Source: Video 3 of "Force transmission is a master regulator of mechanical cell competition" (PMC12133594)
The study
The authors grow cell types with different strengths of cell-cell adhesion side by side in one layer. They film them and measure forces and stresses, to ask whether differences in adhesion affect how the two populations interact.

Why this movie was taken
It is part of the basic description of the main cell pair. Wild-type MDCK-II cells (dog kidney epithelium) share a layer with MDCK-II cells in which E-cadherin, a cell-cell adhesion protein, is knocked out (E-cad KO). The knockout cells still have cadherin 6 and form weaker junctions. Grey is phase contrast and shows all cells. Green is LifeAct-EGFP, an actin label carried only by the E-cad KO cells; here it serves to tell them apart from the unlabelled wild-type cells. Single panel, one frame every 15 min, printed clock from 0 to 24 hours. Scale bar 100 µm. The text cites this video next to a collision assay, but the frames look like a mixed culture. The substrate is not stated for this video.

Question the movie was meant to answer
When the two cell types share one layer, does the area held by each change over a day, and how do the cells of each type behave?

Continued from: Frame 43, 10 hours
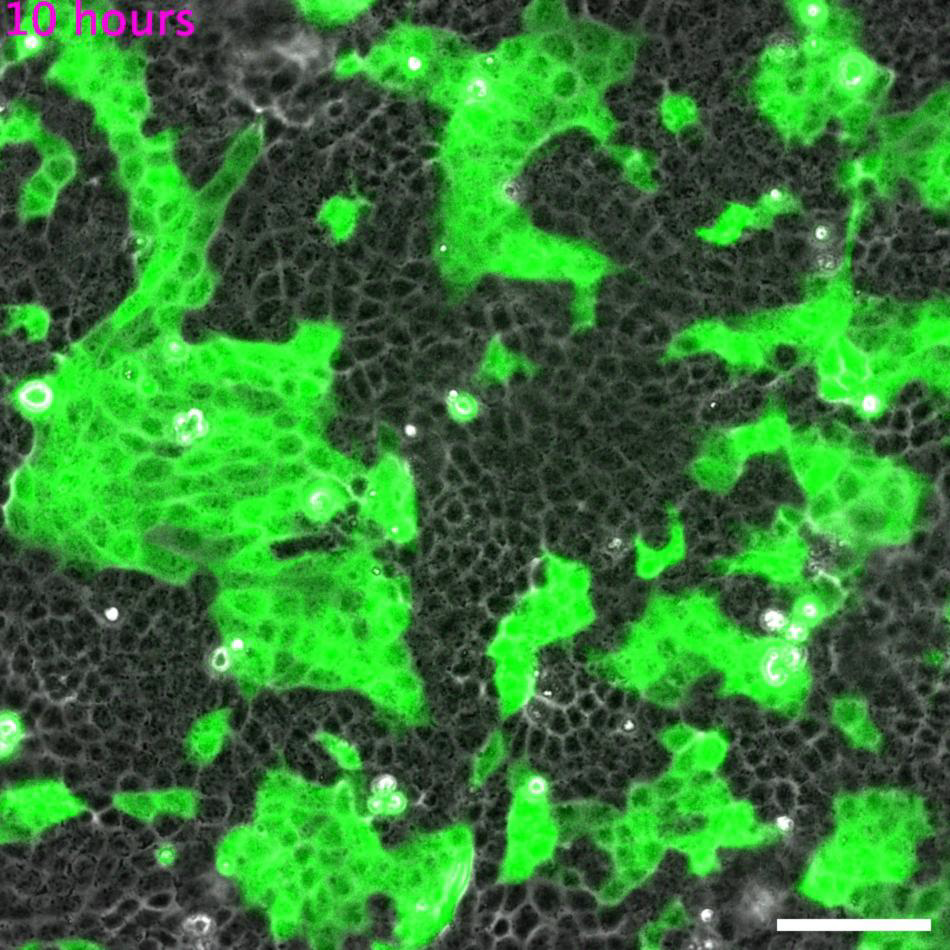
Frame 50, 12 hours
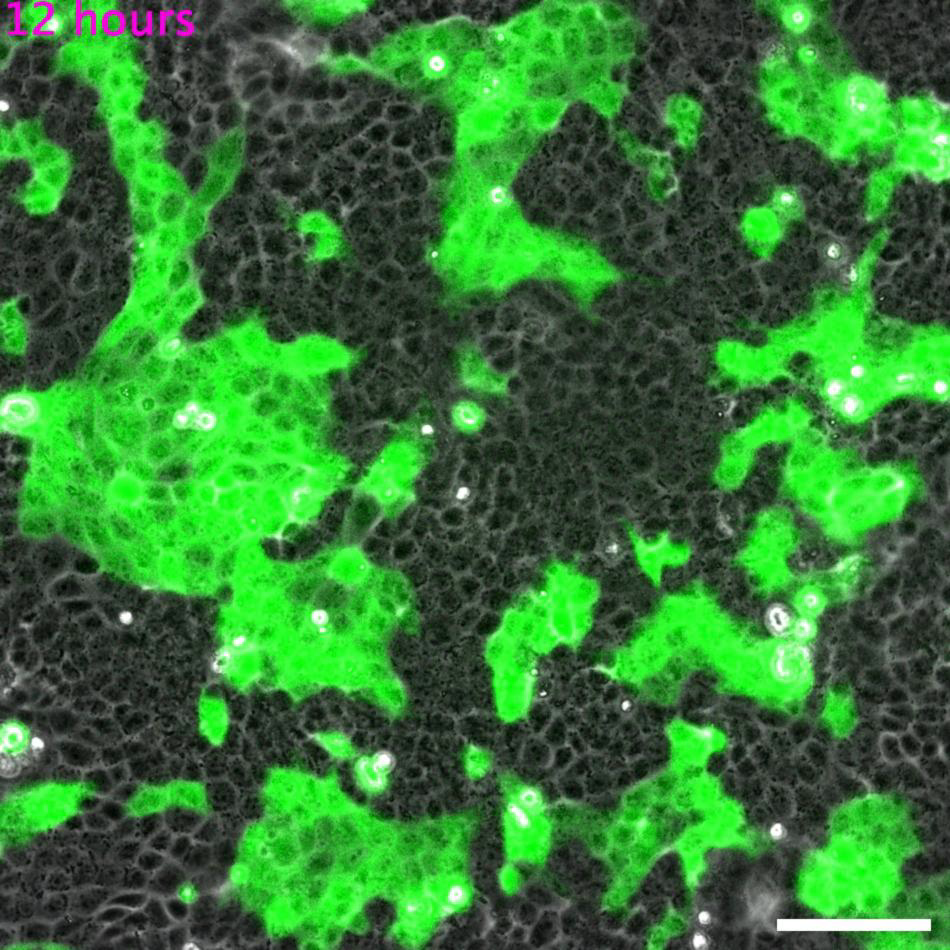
The knockout island rounds into tighter lobes while its internal connections fail. The unlabelled pocket in the large island did not keep closing, as I suggested at 10 hours: it widens after 11 hours and reopens as a channel, leaving the right-hand fragment attached only by a stretched, dim cell. Cells above it lose their common elongation and become polygonal, suggesting that the aligned tension partly relaxed. The lower lobe's outer edge draws in between pointed corners, and cell outlines in the channel favour wild-type occupation.

The thread joining the two upper-right islands also breaks and retracts into both ends, so that link lasted less than two hours. Nearby, an elongated pair and the spindle below the diagonal strand compact, as expected when contractility exceeds junctional hold, though wild-type compression could contribute.

The rounded cell at the large island's left edge has not visibly divided, making mitosis less likely than detachment. Knockout area appears slightly reduced, mainly through compaction rather than obvious cell loss.

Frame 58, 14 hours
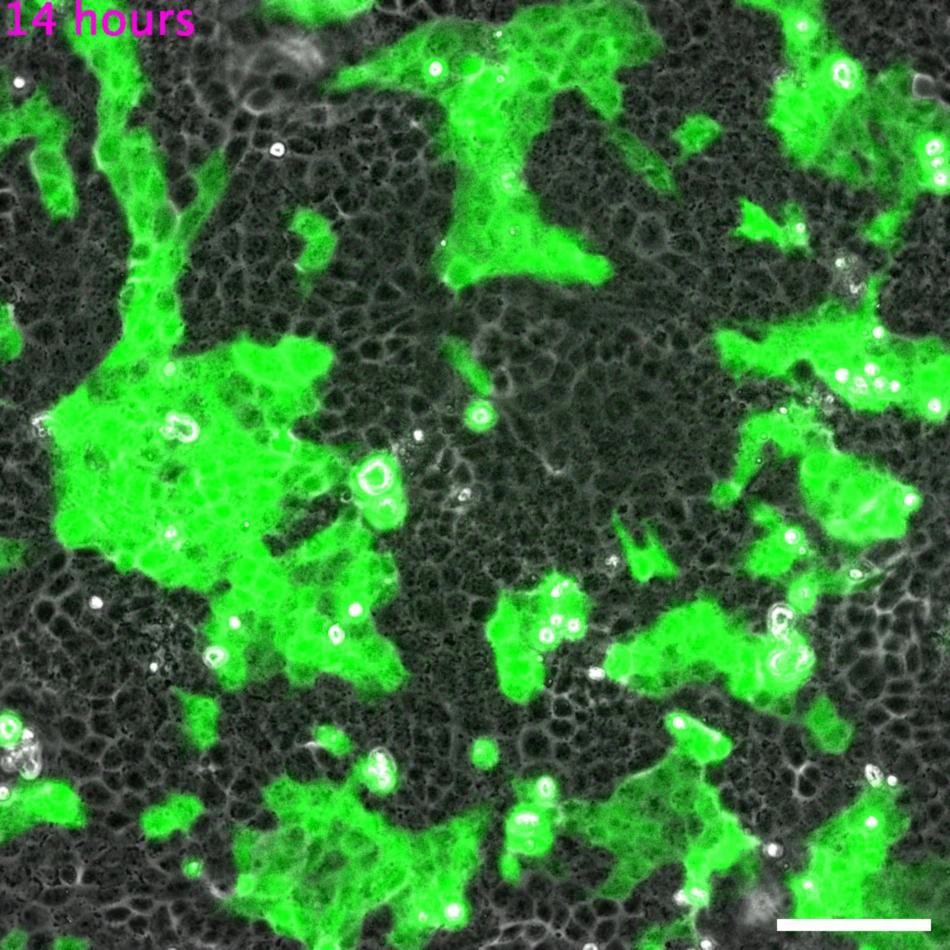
The large knockout island is now contracting as a whole and losing cells at its edges, while wild-type cells follow inward without leaving a lasting gap. Its left front, which had earlier pushed outward, draws in by about 20 µm and its upper-right arm also shortens. Its dim interior cells become brighter and more closely packed, consistent with compaction and thickening. Knockout contractility, wild-type pressure or both could drive this.

The rounded cell at the left edge collapses to phase-bright debris by about 13 hours without dividing, so it was dying or being extruded. The right-hand fragment loses its stretched link within about 45 minutes and rounds into a phase-bright body. The lower lobe then reaches back toward it, narrowing the unlabelled channel again.

Several bright bodies also appear on the bean-shaped central cluster, probably from further cell loss. Knockouts still spread as dim sheets in the upper-right and lower-right clusters, so loss is uneven, but this island's area has clearly fallen.

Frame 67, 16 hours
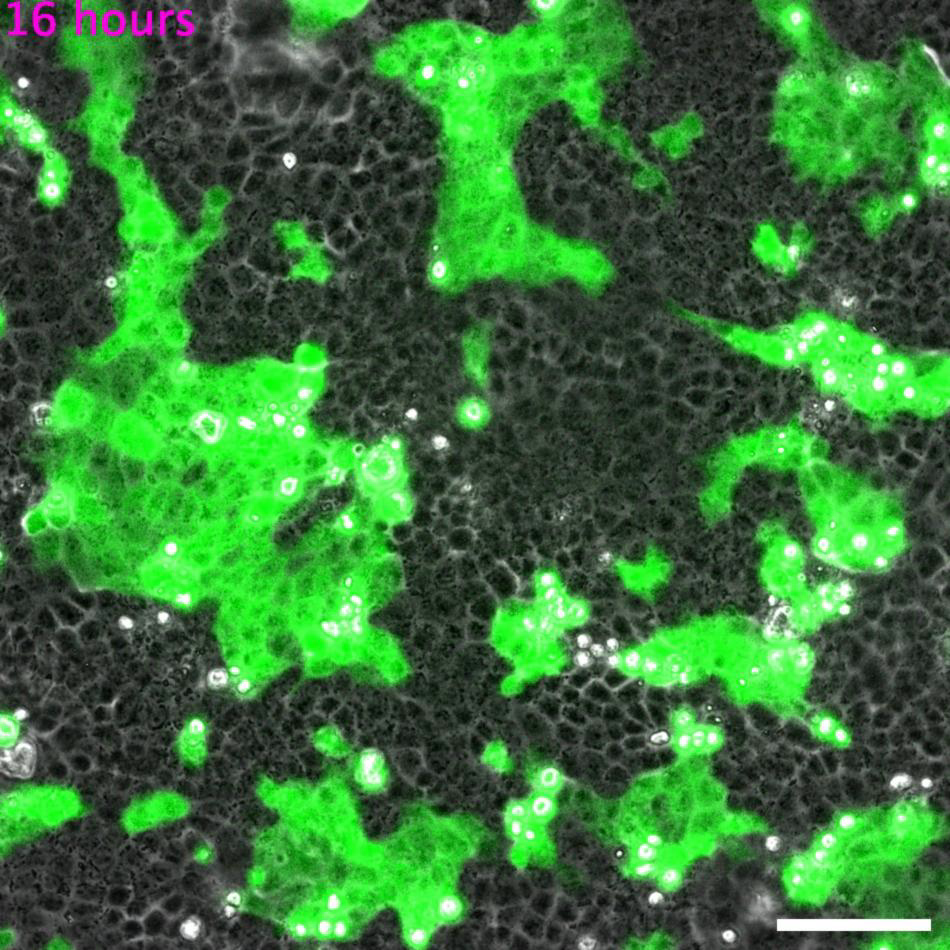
Knockout cells now appear to be rounding up at many sites at once, so cell loss probably speeds up, mostly at cluster tips and in small fragments. Phase-bright bodies multiply on the smaller clusters, nearly doubling across the field in just over two hours. The upper-left spindle thins into a beaded string, and a flat cell below the arched cluster shrinks and then splits into two bright bodies, either fragmenting or dividing. Unlabelled bodies also collect beyond that cluster's tip, probably corpses or shed cells whose origin is unclear. The dim sheet below draws in its left margin as wild-type cells close behind it. Extrusion or death under compression would fit, but the frames cannot show which force dominates.

The large island's contraction pauses and partly reverses: late in the interval its left side flattens, dims and spreads outward by 15 to 20 µm, while its upper-right arm rounds up, and the island regains about 6% in area. Its rounded right-hand fragment rejoins, enclosing the unlabelled pocket again. Attrition therefore coexists with spreading and contact renewal, yet total knockout area still falls, to about 38% of the field.

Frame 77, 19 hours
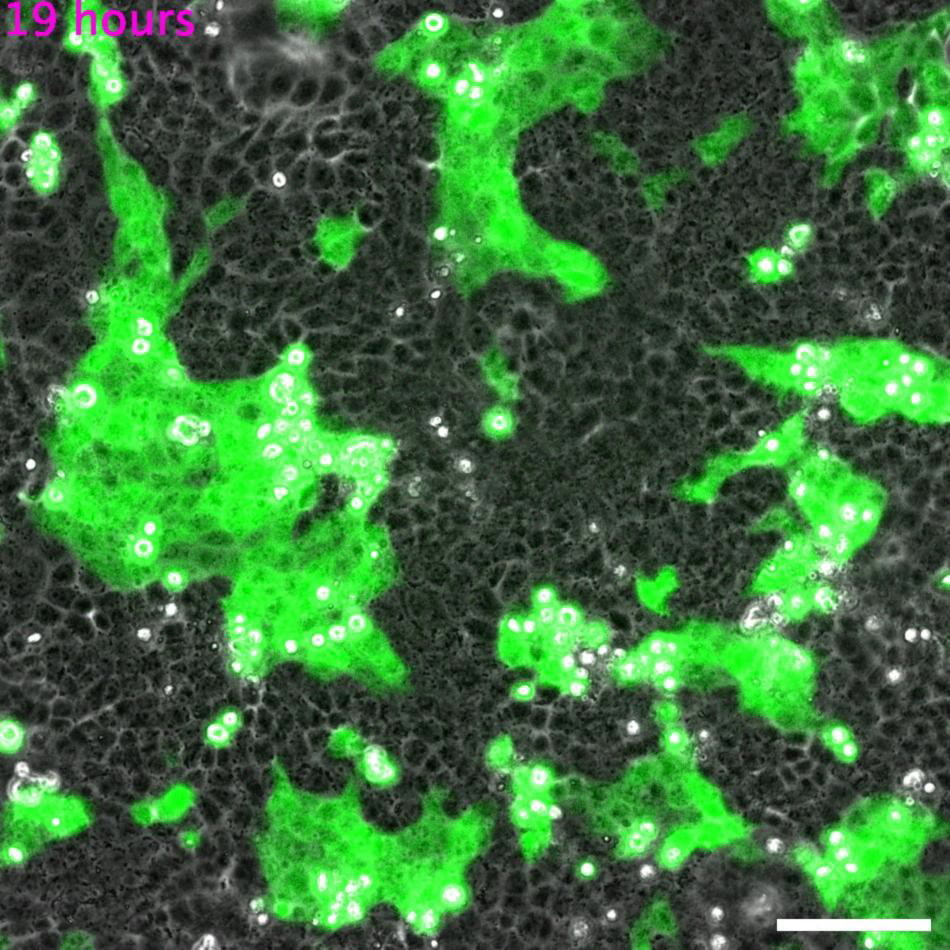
Knockout cell loss now spreads from isolated cells to whole arms and clusters. In the large island, rounded phase-bright bodies accumulate gradually along the upper-right arm, from about ten at 16.5 hours to roughly fifteen by 19 hours, and the right-hand lobe does much the same. They are spaced about one per cell-sized area, so whole rounded or extruded cells piling up fit at least as well as apoptotic fragmentation. Wild-type cells press in beside the arm along a smooth, concave front, and their own sheet stays continuous, with few such bodies away from knockout clusters.

Links are failing too. The upper-left strand thins to a thread while the cells above it round up, and its side branch stretches and separates. On the right, the arch's free limb straightens by about 18.5 hours while its link to its own lobe narrows without parting; that lobe meanwhile extends and joins the cluster below, so contacts are still being made as others weaken.

The loss remains uneven: the upper T-shaped island spreads at its right end as a dim polygonal sheet. The large island's left side stops advancing, so the spreading noted at 16 hours was temporary.

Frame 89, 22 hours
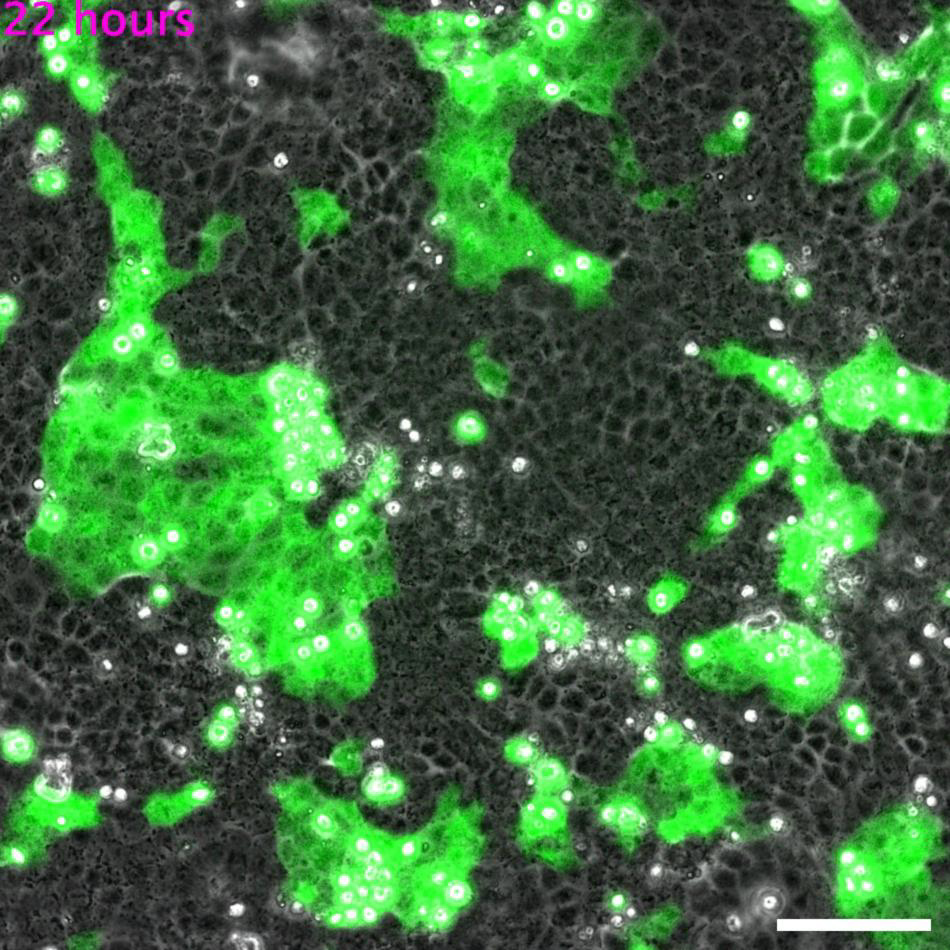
Knockout clusters are now being cut into rounded remnants as their connecting arms die or shed cells, and wild-type cells close over the gaps. The lower-right, bean-shaped cluster's left arm breaks up between about 19 and 21 hours. Its few remaining labelled cells shrink to a round pair, leaving a trail of unlabelled phase-bright debris over an unbroken wild-type sheet. The wild-type cells just below were already broad before the arm broke, so the frames do not show whether spreading or new neighbours filled the space. The cluster beneath compacts after its stalk rounds up and disappears.

The upper-left strand's thread parts by about 21 hours and the right-hand wedge splits, both consistent with weak junctions under tension. The large island's pointed tail retracts, but its left side holds as a polygonal sheet.

The bodies in that island's upper-right arm remain a tight labelled mound for over three hours, which favours piled-up, rounded cells over rapid apoptotic fragmentation, though neither is excluded. Knockout area is clearly shrinking, to about a third of the field, though these frames cannot separate wild-type pressure from knockout contraction.

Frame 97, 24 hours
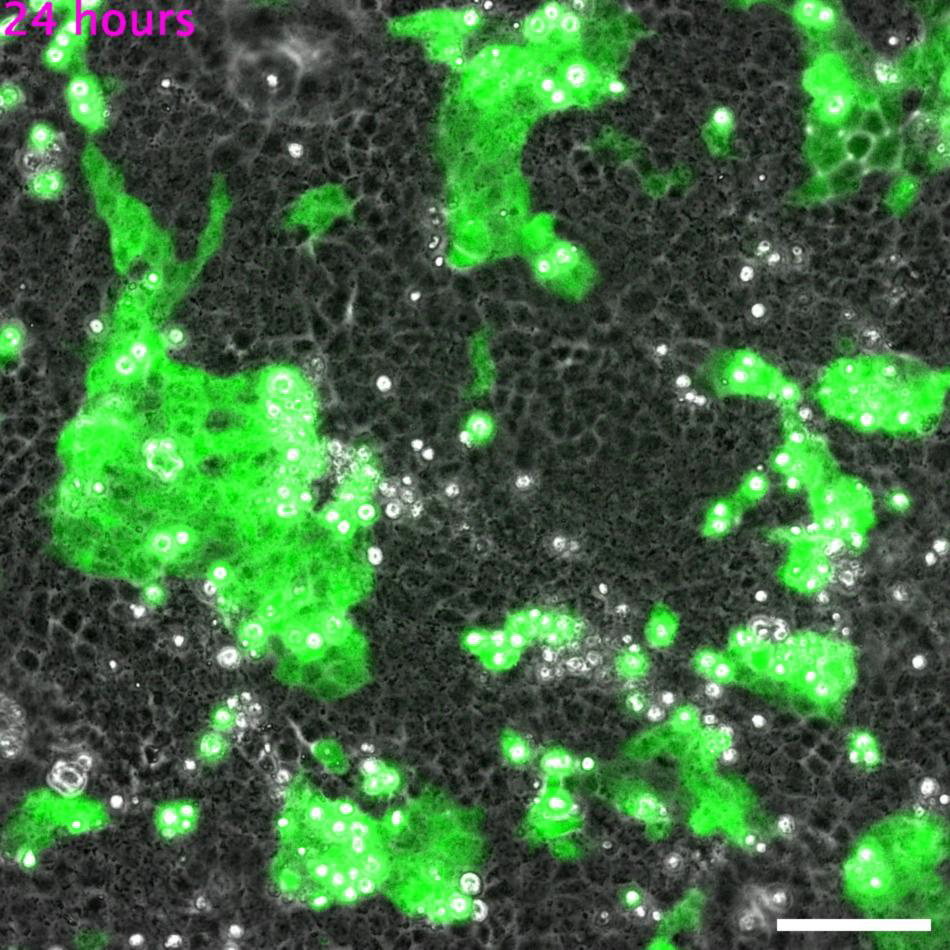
The layer ends the day with knockouts in retreat: their islands shrink by compaction and by continued cell loss, while wild-type cells keep a closed sheet. In the large island, the left margin gradually draws in by about 15 µm, so its apparent stability at 22 hours did not last, and the island loses about a tenth of its area. The upper-right mound thins by roughly a quarter to a third and its remaining bodies fade as wild-type cells advance beside it, consistent with shedding or breakdown of piled-up cells.

Isolated knockouts fare worst. One below the central remnant fades and is gone by about 23.5 hours; another, to the upper right, leaves only unlabelled phase-bright bodies, consistent with death and loss of LifeAct-EGFP. The right-hand side strand breaks into rounded pieces, again suggesting weak junctions under tension.

Some knockouts still extend, notably the side branch above the large island. Knockouts now hold about 30% of the field, down from about 43%. Wild-type compression, knockout contractility and reduced survival could all contribute; measuring stress would help separate them.

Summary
Epithelial cells in a confluent layer share contractile forces through their junctions, so one type gains ground only as the other compacts, moves or is lost. From 0 to 9 hours, E-cad KO strands draw up into lobed islands while their contacts repeatedly fail and re-form, and wild-type cells fill the vacated margins. Recoil at breaks suggests that contractility strains weak cadherin 6 junctions, although wild-type pushing could contribute. Knockouts still divide early, with divisions of isolated cells near 2 and 2.5 hours, and total knockout area stays at 43 to 44% of the field through 9 hours. One rounded knockout is lost between 8 and 9 hours, and another collapses to debris near 13 hours. Area starts to fall after about 11 hours. By 16 hours phase-bright bodies are widespread, and from 16 to 24 hours whole arms and small clusters break up or shrink. The bodies on the large island's upper-right arm build up over about three hours, persist as a mound and then partly thin, which fits piled-up, extruded cells at least as well as apoptosis. The wild-type sheet stays closed throughout.

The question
Yes, the areas change: knockouts fall from about 43% of the field to about 30%, losing nearly a third of their area, and wild-type cells gain the rest. The 0- and 9-hour frames show mostly rearrangement, and the 16- and 24-hour frames show loss. Knockouts compact, break contacts, rejoin, sometimes spread, and round up or disappear. Wild-type cells remain a cohesive sheet and advance without lasting gaps; many bodies lie over them by 24 hours, but they are densest next to knockout clusters and their origin is unclear. The movie answers the descriptive question clearly for this one field, though dim or dying knockouts that lose LifeAct would be undercounted. It cannot show that adhesion or stress causes the loss. In the authors' companion movie with even more weakly adhering double-knockout cells, E-cad KO cells hold or gain ground over the same 24 hours while bodies still accumulate on them, so the net outcome appears to depend on the neighbour.

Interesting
Loss comes late. Bodies are sparse at 9 hours, about four times as many at 16.5 and about seven times at 24, so elimination may need a density or stress threshold. I am confident of the timing, not the cause; imaging damage or medium depletion could contribute, although the companion movie makes them a less likely sole cause of the area loss. Varying seeding density, with knockout-only and unimaged controls and a caspase reporter, would test this.

Knockouts near wild-type cells seem most vulnerable. From 16 to 24 hours bodies are mostly two to three times denser at 10 to 30 µm from the boundary than deeper inside islands, and small fragments and arms are almost all boundary. In the authors' companion interface movie, bodies on the knockout side increase within about 60 µm of the wild-type front but not beyond 100 µm, and the authors state there that only knockouts touching wild-type cells are eliminated. Confidence in the pattern is moderate to good; why contact raises risk is not shown. Tracking each loss against boundary distance and island size, with micropatterned islands and traction or stress maps, would test it.

Wild-type cells appear more tightly packed at 24 hours despite holding more area, so proliferation may drive their gain more than spreading. Confidence is low, because their outlines become hard to see. Nuclear labelling and counting, with and without division blocked, would test it.

